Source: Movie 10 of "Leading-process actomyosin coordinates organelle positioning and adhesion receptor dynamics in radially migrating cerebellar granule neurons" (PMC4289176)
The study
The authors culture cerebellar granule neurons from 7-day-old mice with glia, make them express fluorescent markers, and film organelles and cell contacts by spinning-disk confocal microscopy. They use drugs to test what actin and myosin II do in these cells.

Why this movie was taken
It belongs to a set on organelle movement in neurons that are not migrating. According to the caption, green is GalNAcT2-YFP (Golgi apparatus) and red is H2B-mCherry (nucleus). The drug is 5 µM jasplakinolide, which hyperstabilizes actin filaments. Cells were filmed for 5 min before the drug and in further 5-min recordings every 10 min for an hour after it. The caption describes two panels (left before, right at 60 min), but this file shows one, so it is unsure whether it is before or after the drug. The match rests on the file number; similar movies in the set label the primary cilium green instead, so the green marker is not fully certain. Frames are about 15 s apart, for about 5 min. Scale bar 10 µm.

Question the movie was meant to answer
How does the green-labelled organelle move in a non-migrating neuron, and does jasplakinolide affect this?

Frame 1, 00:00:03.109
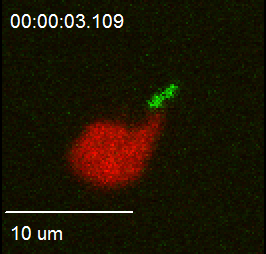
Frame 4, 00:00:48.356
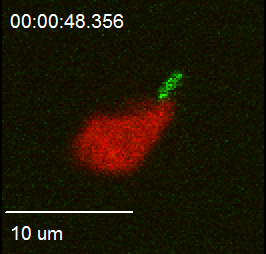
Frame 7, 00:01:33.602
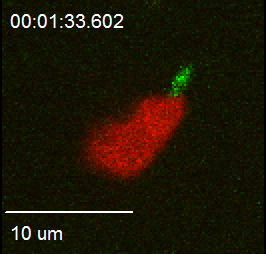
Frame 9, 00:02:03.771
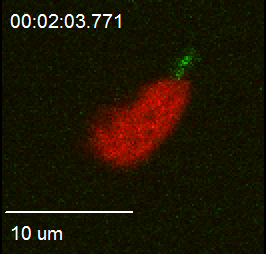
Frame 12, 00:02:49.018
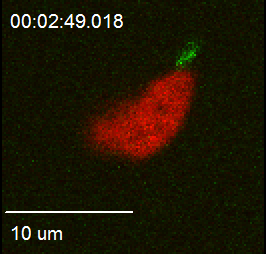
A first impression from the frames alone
A narrow nuclear beak becomes the leading lobe within about 90 s. Seen: a beak about 3 µm long touches the organelle's base region, its notch fills, and by frame 7 it is a blunt lobe about 3 µm wide. Nuclear material appears to enter a protrusion that already exists rather than the whole nucleus stretching evenly. Inference: a local pull at one point of the nuclear envelope (LINC–dynein) could make a beak first, with bulk chromatin following by pressure or viscous flow. A tapering tip is more suggestive of a point pull than of pushing from behind. Rolling through the focal plane could imitate it.

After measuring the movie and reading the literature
Thin front of a neuron's nucleus becomes broad
In one filmed mouse cerebellar neuron, a thin beak of the nucleus next to the Golgi became a broad front lobe within about 90 seconds, but five other movies did not repeat it in full, and the film cannot separate real flow of the nucleus from a tilt or a focus shift.

A neuron must bring its large nucleus into a thin process. The first reader saw a thin nuclear beak become a broad lobe and suspected a pull at one point. The test that would decide this, a 3D stack with an envelope marker, cannot be run on this file.

The change of outline is real in this one cell. One micrometre behind the tip the nucleus is about 1.4 µm wide in frame 1 and 2.6 µm in frame 7, in ranges that do not overlap across 48 settings. Further back it narrows. The front 3 µm rises from 18% to 28% of the nuclear signal while the total is nearly flat, and the nucleus lengthens by about 0.9 µm. At 2 µm behind the tip, however, the ranges overlap, and one threshold shows no widening.

Several measurements speak for focus or tilt. A red haze lies beside the notch from frame 1 and the beak is dimmer than the later lobe. The largest step, frame 3 to 4, comes with a jump of about 1 µm in nucleus and Golgi together. The notch edge and then the rear blur, and in-plane signal later rises by 17%. The forward motion of about 5 µm includes any stage drift, as the frame has no landmark.

None of the five other movies repeats the fine beak. The pre-drug panel of Movie 20 makes a blunter lobe, which dims and refills. There the cilium was 1.7-2.2 µm away while the lobe formed, which does not favour a pull by direct contact. Movies 8, 9, 18, 19 and the drug-treated panel show no such event.

By eye, the Golgi track and nucleus resemble the 'Pre' panel of Figure 3C, so jasplakinolide is probably not involved. The paper plots organelle speed there, and the passages I read do not discuss nuclear shape.

I favour ordinary reshaping of a soft nucleus (about 55%) over tilt or focus shift (about 40%). The cause is untested: there is no microtubule, membrane or motor data, and a push would look the same. The nearest paper I opened, a review on the same cells, already describes nuclear deformation, rotation and transient motor forces at small points of the envelope. The 2018 study it cites could not be opened. What is left as new is one 90-second outline sequence in one cell.

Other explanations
(1) Tilt, roll or focus shift of an already bent nucleus: about 40% as the main cause. For: haze in frame 1, dim beak, jump at frame 3->4, notch blur then rear blur, rising in-plane signal; nuclear rotation is reported as frequent in these neurons (review). Against: the widened front persists over frames 5-12 despite continued jitter, and the shoulder narrows while total is flat; a tilt swapping front for rear could do the same. (2) Local LINC-dynein pull at the beak, a sub-case of the best explanation: about 15%. No microtubule, envelope, motor or inhibitor data. For: projected contact of beak and organelle base. Against: no contact when the Movie 20 lobe formed. (3) Actomyosin push from behind or traction from the front, also a sub-case: equally compatible and untested. (4) Jasplakinolide effect: unlikely from the Fig 3C resemblance. (5) Saturation, red bleaching or threshold noise: rejected for the 1 µm width (at most 12 saturated pixels; red total does not fall; 48-setting sweep), not for the 2 µm width. (6) Lateral stage drift: cannot change width or length, but can account for some or all of the displacement.

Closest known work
Nearest opened: PMC7080992 (passages), a review on nuclear translocation in neurons. Same: cerebellar granule cells, extensive nuclear deformation in constrictions, frequent nuclear rotation, kinesin and dynein exerting transient forces at small points of the nuclear envelope. Left as new after it: only a 90-s outline sequence in one cell, beak then lobe beside the Golgi, which the passages read do not describe. Others: PMC11310688 (passages), Nesprin-2 coordinating kinesin-1 and dynein in granule cell nuclear migration; no beak sequence in the passages returned. PMC5331215 (passages), drebrin in granule neuron nucleokinesis; the search returned nothing on nuclear shape. PMC11338266 (abstract only), pulling and pushing in confined cancer cells. NOT OPENED: Wu et al. 2018, Development dev158782 ('point force'), known only through citations, the likeliest place for the same shape change; its commentary PMC6048600 was not in the collection.

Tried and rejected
Threshold and smoothing noise (rejected at 1 µm, not at 2 µm), saturation and red bleaching, a drug effect. Edge-blur profiles did not separate flow from tilt. Shape numbers for Movies 18 and 19 were discarded: Movie 18 segmentation failed and both used the wrong scale bar (63 px, not 126). My first draft called the image jitter a few pixels; it reaches about 14 px, and I corrected that. Folder other27 was already in the sandbox and was not used.

